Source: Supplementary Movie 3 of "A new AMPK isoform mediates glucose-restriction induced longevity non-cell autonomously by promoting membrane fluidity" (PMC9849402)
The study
The authors feed C. elegans either control E. coli (ad libitum, AL, diet) or E. coli mutants low in glucose (glucose-restricted, GR, diet), and test how diet and the energy-sensing kinase AMPK affect lifespan, fat and cell membranes.

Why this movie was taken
It is one of a set of FRAP (fluorescence recovery after photobleaching) recordings used to measure membrane fluidity. Movies 3 and 4 appear to be the aak-2(ok524) pair, which lacks a catalytic AMPK subunit; from the file order this one is probably the AL diet, but the caption does not say. Green is membrane-associated GFP (GFP-CAAX, glo-1 promoter) in intestinal cells of an L2-L3 larva. A circular region (radius 0.75 µm) of intestinal membrane was bleached with a 488 nm laser for 5 s; the small circle marked 1 is presumably this region. The methods give one image every 2.0 s for 90 s, but the file has 41 frames and no printed clock, so exact timing is unsure. Single panel, no scale bar.

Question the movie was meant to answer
How does the GFP signal in the marked membrane region change over time around the bleach, in a worm without aak-2?

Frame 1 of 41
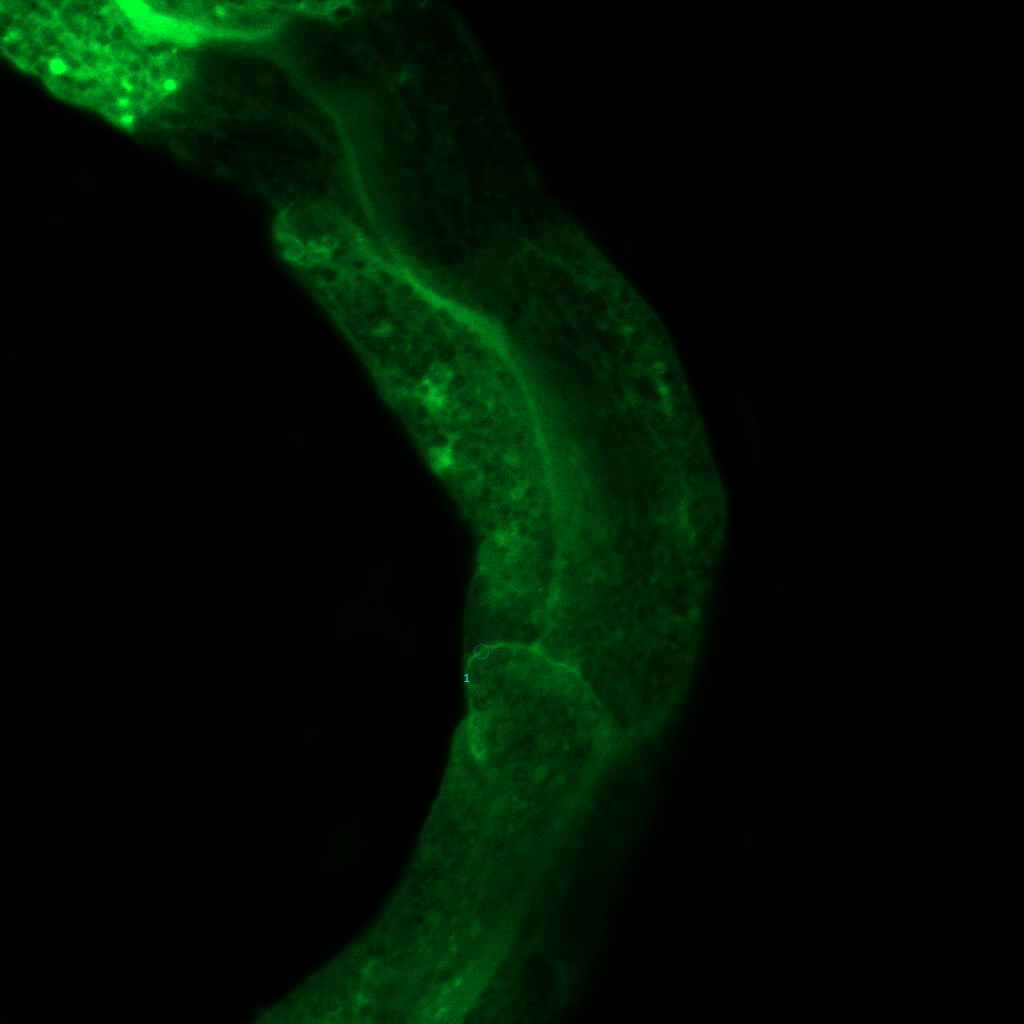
The intestine of this larva is a tube of large epithelial cells, paired around a central lumen, that absorb food and store fat. GFP-CAAX is held by a lipid anchor, most likely in the inner leaflet of the plasma membrane, where it can slide sideways among the lipids. Here it marks a bright seam along the gut's midline, probably the apical membranes facing the lumen, and a thin arched line where neighbouring cells meet. Fainter label fills the cell bodies, likely internal membranes plus some unanchored GFP, around dark round spaces that are probably lipid droplets or gut granules. In the cell above the border, a strip about 3 µm wide beside the border carries only about 55% of the label found deeper inside, so that zone is already poor in labelled membrane. One cell toward an end of the field is far brighter, perhaps because the transgene is expressed unevenly.

The planned bleach targets a small patch of the arched cell border near its outer, basal end. Unbleached GFP-CAAX must then diffuse in, so the speed of refilling reports how freely molecules move in the membrane, although vesicle delivery or exchange with the cytoplasm could contribute. AMPK normally restrains fatty-acid synthesis, so losing AAK-2 could alter membrane lipids.

The border runs unbroken through the marked circle at about the same strength as along the rest of its outer arc, which fits a membrane not yet bleached.

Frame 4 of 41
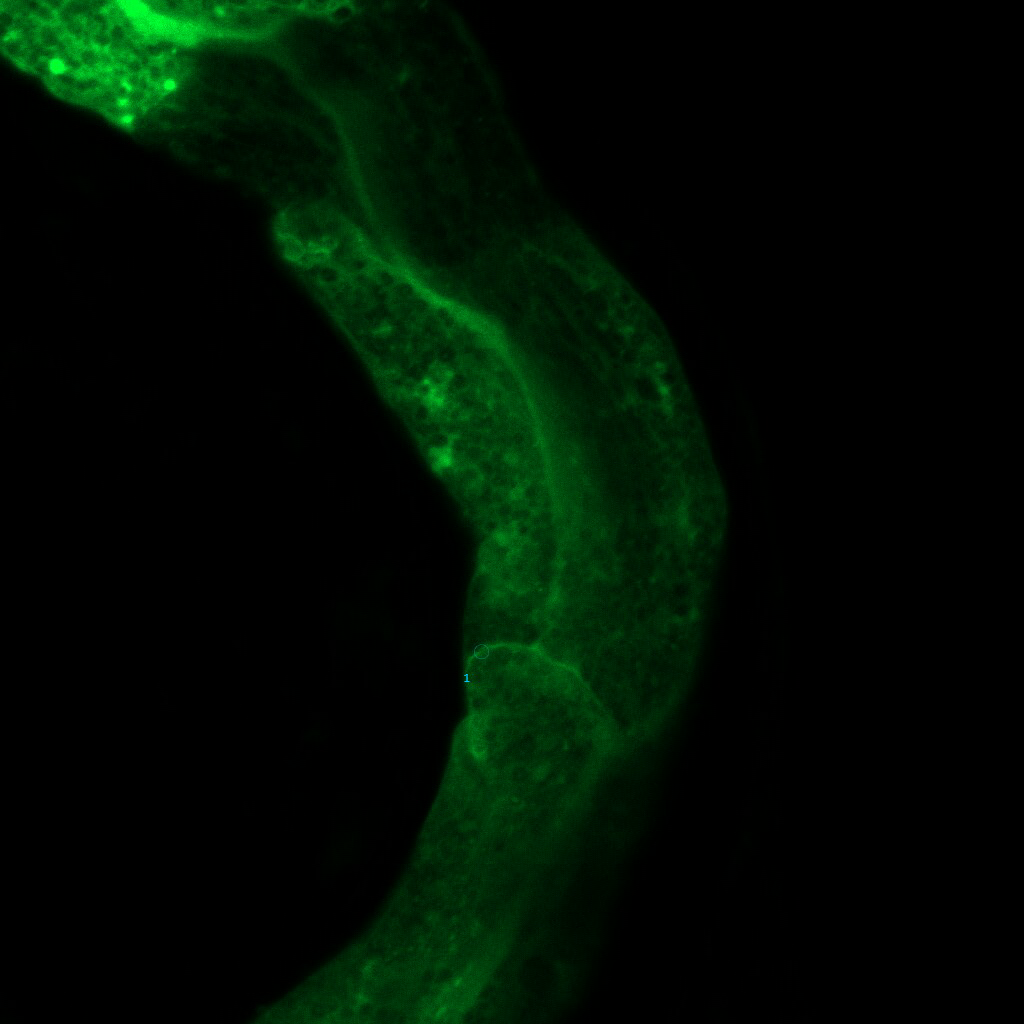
The gut cells hold steady over these few frames, and the GFP-CAAX pattern is close to equilibrium. Anchored molecules are presumably sliding along the membrane throughout, but label leaving any patch is replaced by label arriving, so that movement stays invisible until a bleach upsets the balance. The arched border keeps its shape, and the membrane in the marked circle still holds about 98% of its starting signal, so it has not been bleached yet.

The larger bright clusters and dark round compartments in the neighbouring cell stay in place, so the same stretch of membrane can be followed. Routine imaging has a cost, however: label far from the circle fades by about 4% over these three intervals, a little more than the circle itself. Later recovery will therefore have to be judged against unbleached tissue. Nothing here yet bears on membrane fluidity without AAK-2.

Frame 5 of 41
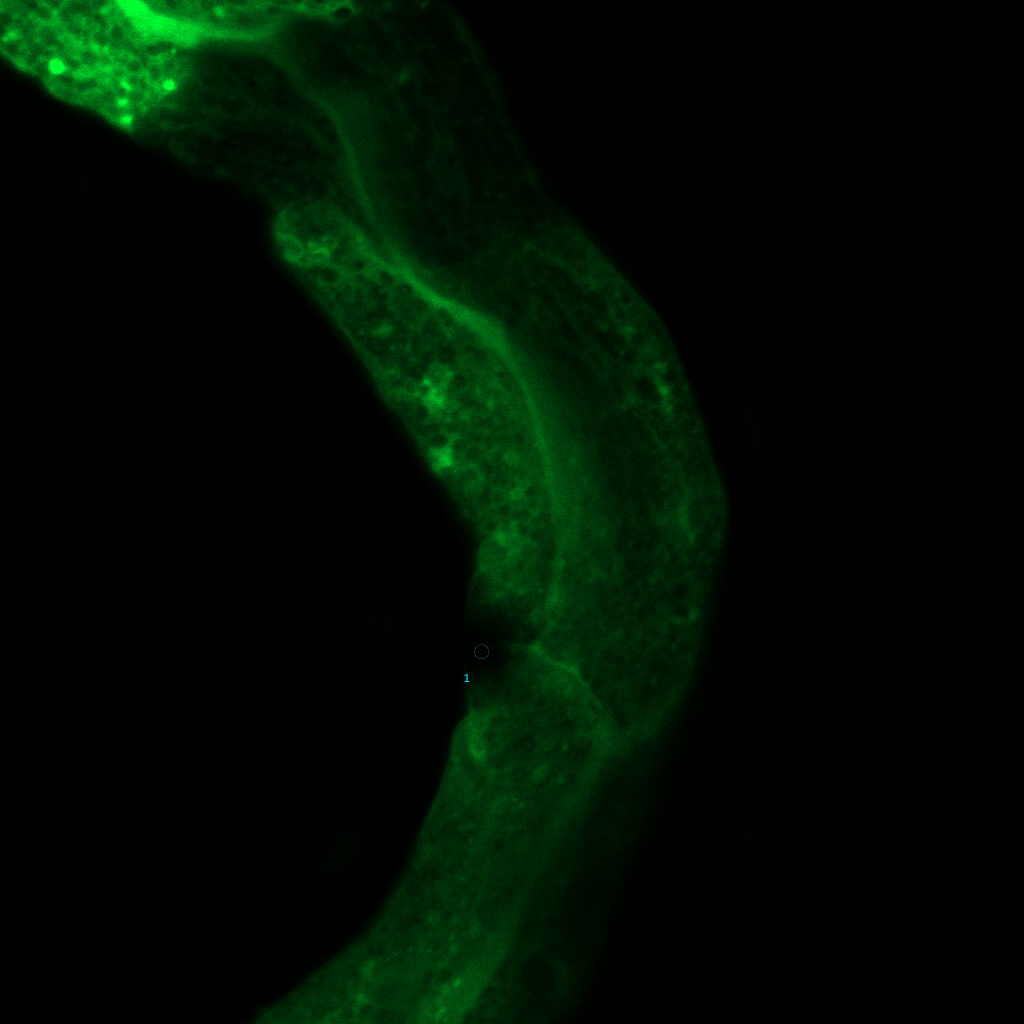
The laser has now destroyed GFP-CAAX fluorescence at the outer end of the cell border. The marked circle keeps only about 3% of its signal, and the loss reaches well beyond it, falling to one half about 4.5 µm from the circle's centre, or six times its 0.75 µm radius. The outer arch has disappeared, while the midline junction, roughly 6 µm away, keeps about three quarters of its signal. Both adjoining cells also darken inside, which fits a border made of two closely apposed membranes, with internal or unanchored GFP bleached too.

The spread probably has two causes: stray or out-of-focus laser light, and label moving through the beam during the roughly 5 s bleach. The cell across the midline loses about 11% at the same moment. It should not exchange GFP with the bleached cells, so this points to spreading light as at least part of the explanation. Tissue keeps its shape, and cells about 25 to 30 µm away lose only about 4%, so this looks like loss of fluorescence rather than a torn cell. Refilling must now draw on more distant membrane and cytoplasm, so its speed will not reflect lateral diffusion into the circle alone.

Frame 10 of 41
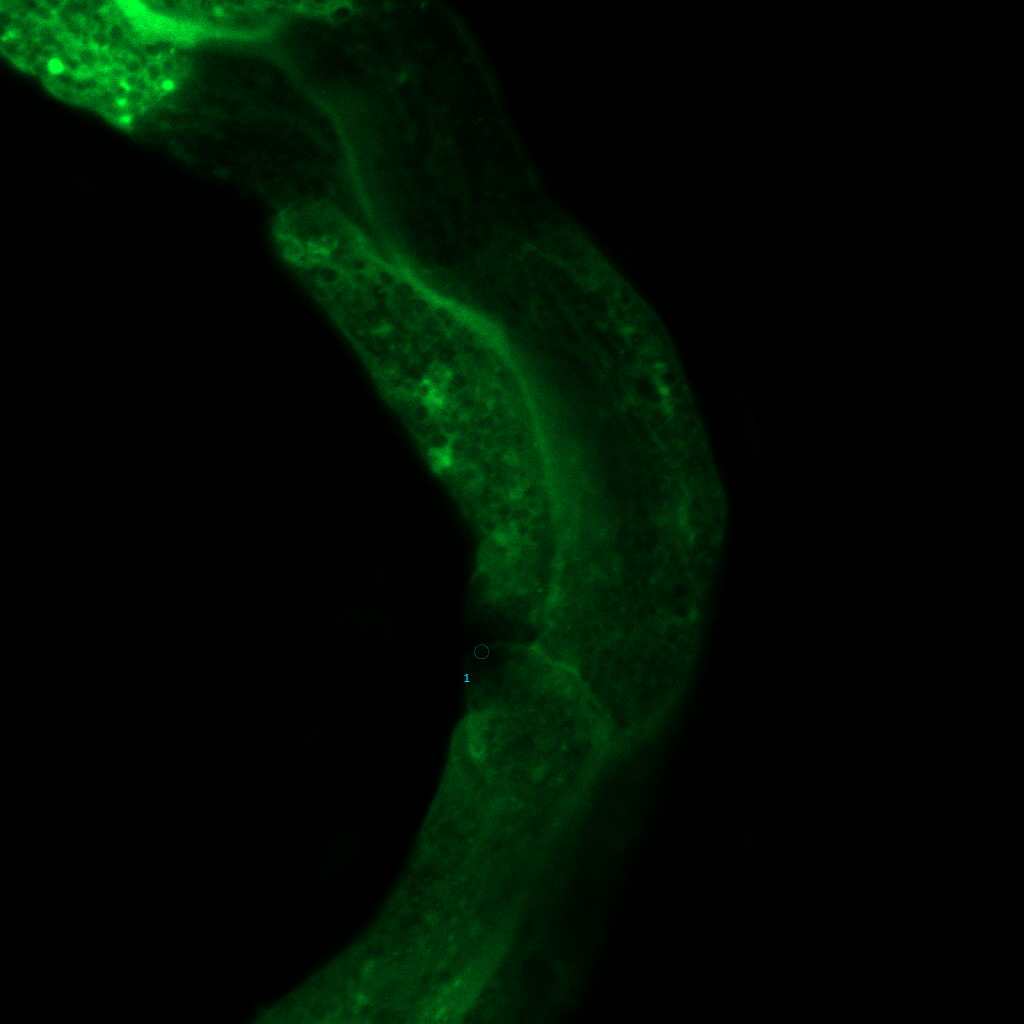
Unbleached GFP is now moving back into the damaged area, so at least part of the label is mobile in this aak-2 worm. The marked circle climbs steadily from about 3% to 13% of its pre-bleach signal, roughly 10 s after the bleach at 2 s per frame. The outer border reappears as a thin, faint line, rising from about 13% to 24%, and the lower cell's outer corner recovers alongside it. The whole outer arc gains together while the signal stays highest toward the midline junction, which fits GFP-CAAX spreading down a smooth gradient within the membrane.

The interiors refill more modestly. The lower cell's darkened interior rises from about 33% to 40% of its own starting level, and the upper cell's wedge from about 28% to 35%. The wedge looks much darker mainly because it was already dim before the bleach, so its appearance does not show a slower exchange. GFP is too large to pass through gap junctions, so each cell must draw on its own pool. Recovery in the circle therefore mixes membrane and interior signal from two cells.

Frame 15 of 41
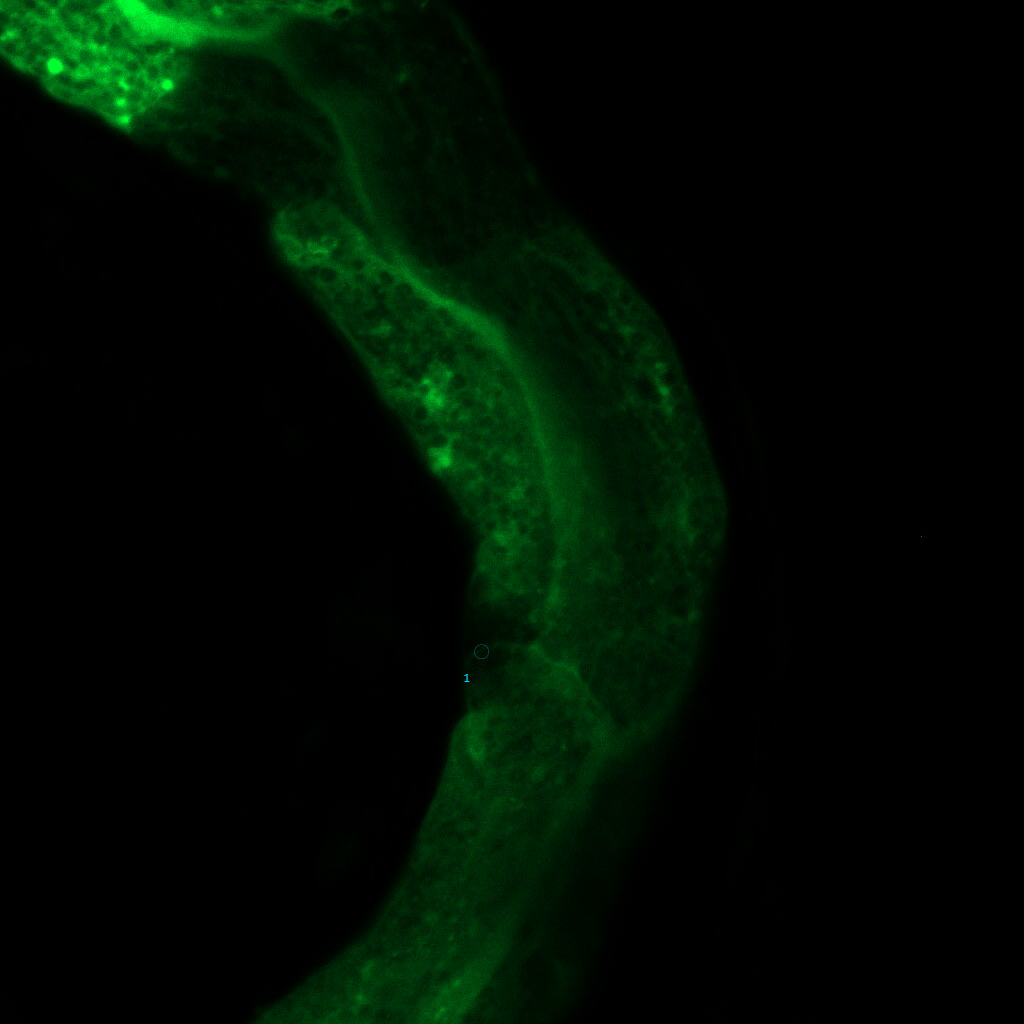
GFP-CAAX keeps spreading along the cell border, which now shows as a more continuous, still faint arch from the midline junction to the marked circle. The circle reaches about 22% of its pre-bleach signal, or 23 to 25% after allowing for imaging loss, and the lower cell's outer edge is faintly outlined beyond it, as expected if label moves through continuous lateral and basal membrane. Meanwhile the unbleached border past the junction fades from about 79 to 75% of its former signal over the interval, slightly more than imaging alone explains, so it may be giving label up.

The upper cell's wedge gains only about 2 to 3% of its own starting level while the line beside it gains about 5%, so refilling of that interior is unlikely to explain the line. This favours sliding within the membrane, although the lower cell's hazy interior could still supply some label.

If the bleached stretch falls off over about 4.5 µm, this rise in about 20 s would need a diffusion coefficient near 0.2 µm²/s. That is only a rough guess. It is slower than the roughly 1 µm²/s reported for the membrane pool of a farnesylated GFP fusion measured by another method in cultured cells [PMC7793866]. Without a control it cannot reveal an effect of losing AAK-2.

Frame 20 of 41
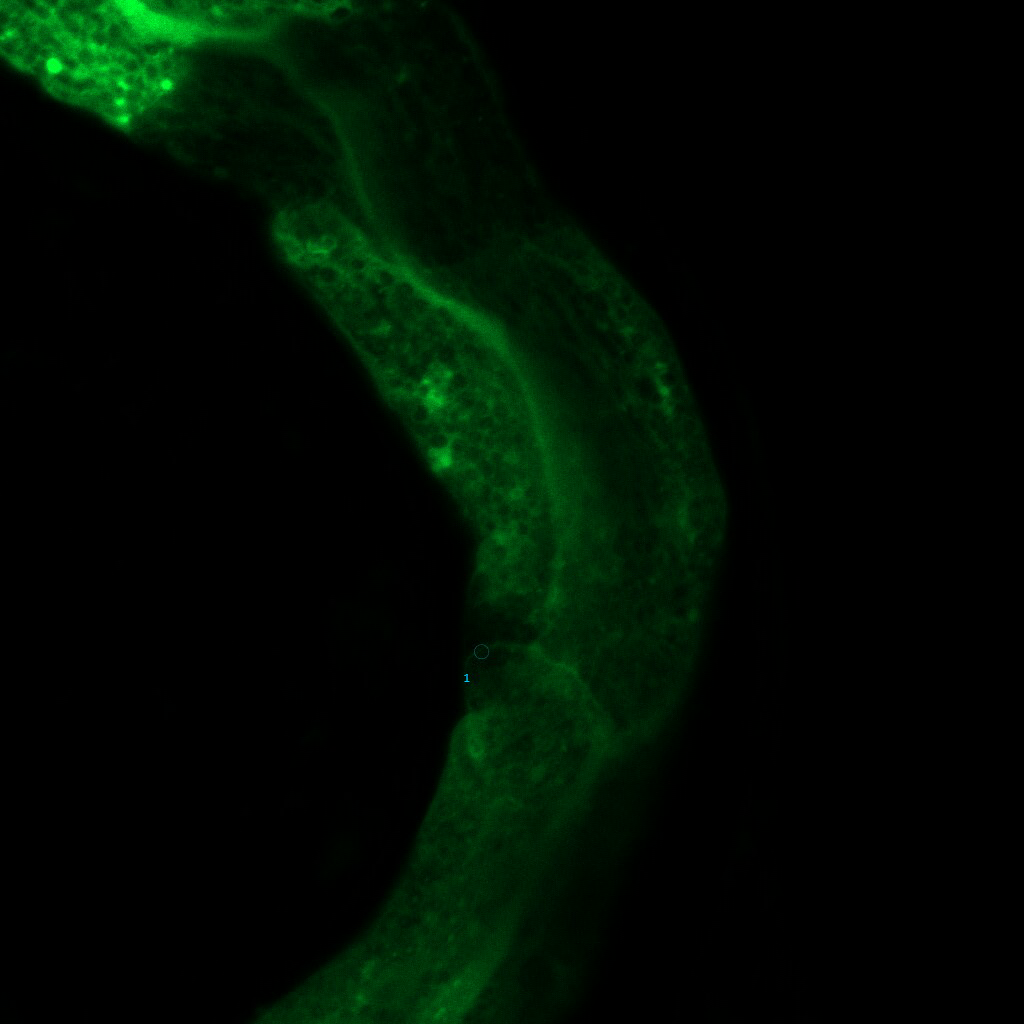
Recovery continues at about half its earlier pace. The marked circle rises from about 22% to 26% of its pre-bleach signal, or to 28 to 30% after allowing for imaging loss, compared with a gain of about 9% over the previous five frames. The cell border strengthens between the midline junction and the circle, and the lower cell's haze thickens a little. Diffusion slows this way as the gradient between bleached and unbleached membrane flattens, especially after such a wide bleach, so slowing does not by itself mean that some GFP-CAAX is immobile.

The upper cell's wedge still has a fairly sharp inner limit roughly 30 s after the bleach, at 2 s per frame. That limit lies where it did before the laser fired, so it marks a zone that was always poor in label rather than the edge of the bleach. Its persistence therefore says little about how fast label mixes inside that cell. Relative to its own starting level the wedge has crept up to about 38%.

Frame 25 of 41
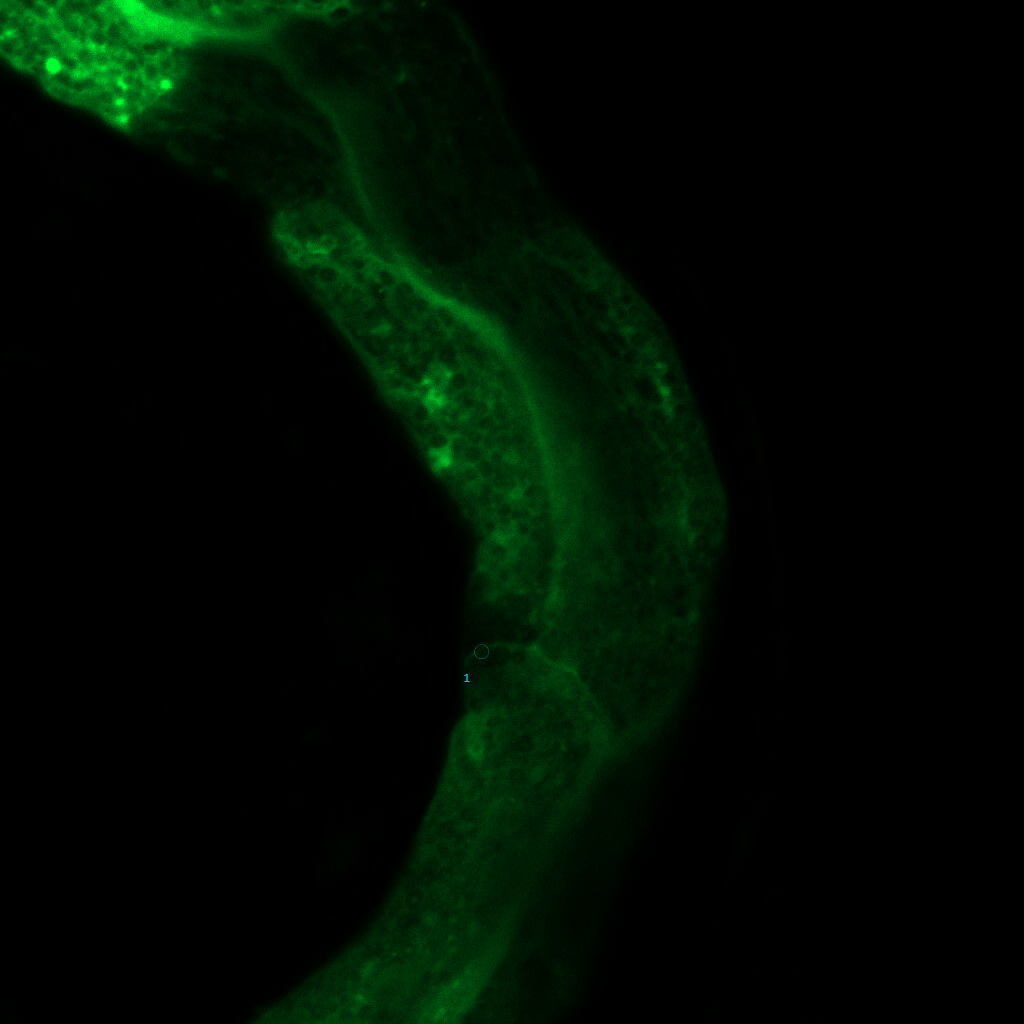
GFP-CAAX is still moving into the bleached membrane, slowly. The marked circle rises from about 26% to 30% of its pre-bleach signal, several times the flicker between neighbouring frames. The gain is partly hidden, because tissue far from the bleach loses a further 1 to 3% to routine imaging over the same interval. After allowing for that loss, the circle stands at about 31 to 35%. Earlier FRAP work with this reporter likewise corrected each recovery against an unbleached reference region [PMC4833288].

The border stays continuous from the midline junction to the circle, and the outer end strengthens most. The lower cell stays dim just inside its outer corner, where round dark bodies now stand out beneath the refilled line. That strip was already somewhat dimmer before the bleach, so these are probably vesicles or droplets that exclude label. The upper cell's wedge, also dim from the start, barely changes in raw signal. A measurement in the circle that includes such interior would understate recovery of the membrane itself.

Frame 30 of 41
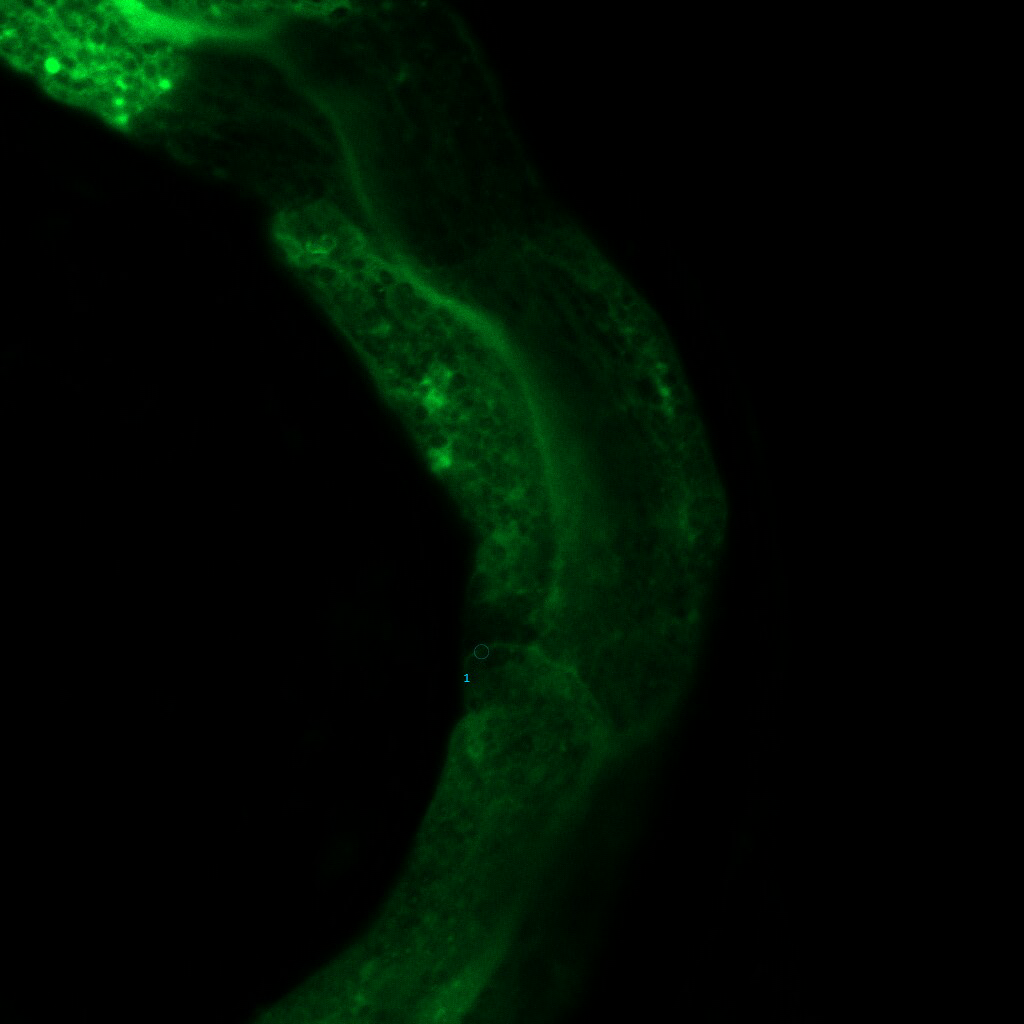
Label keeps trickling into the bleached zone. The marked circle rises from about 30% to 32% of its pre-bleach signal, or 35 to 39% after allowing for imaging loss, about 50 s after the bleach at 2 s per frame. GFP-CAAX still forms a thin, continuous border from the midline junction to the circle and faintly around the lower cell's outer corner. The unbleached border past the junction loses about 7% of its remaining signal in the same interval, more than the roughly 1 to 3% lost in distant tissue. That is what would be seen if this stretch were supplying the bleached one, although a small focus drift could also dim it.

A few round compartments in the upper cell near the wedge change their outlines, more than the same kind of texture farther from the bleach, from organelle movement or a local focus shift.

One caution: the border is two membranes too close to resolve, so the refilled line could come mostly from the lower cell, and need not show recovery in both. Whether losing AAK-2 slows this process still requires the matched controls.

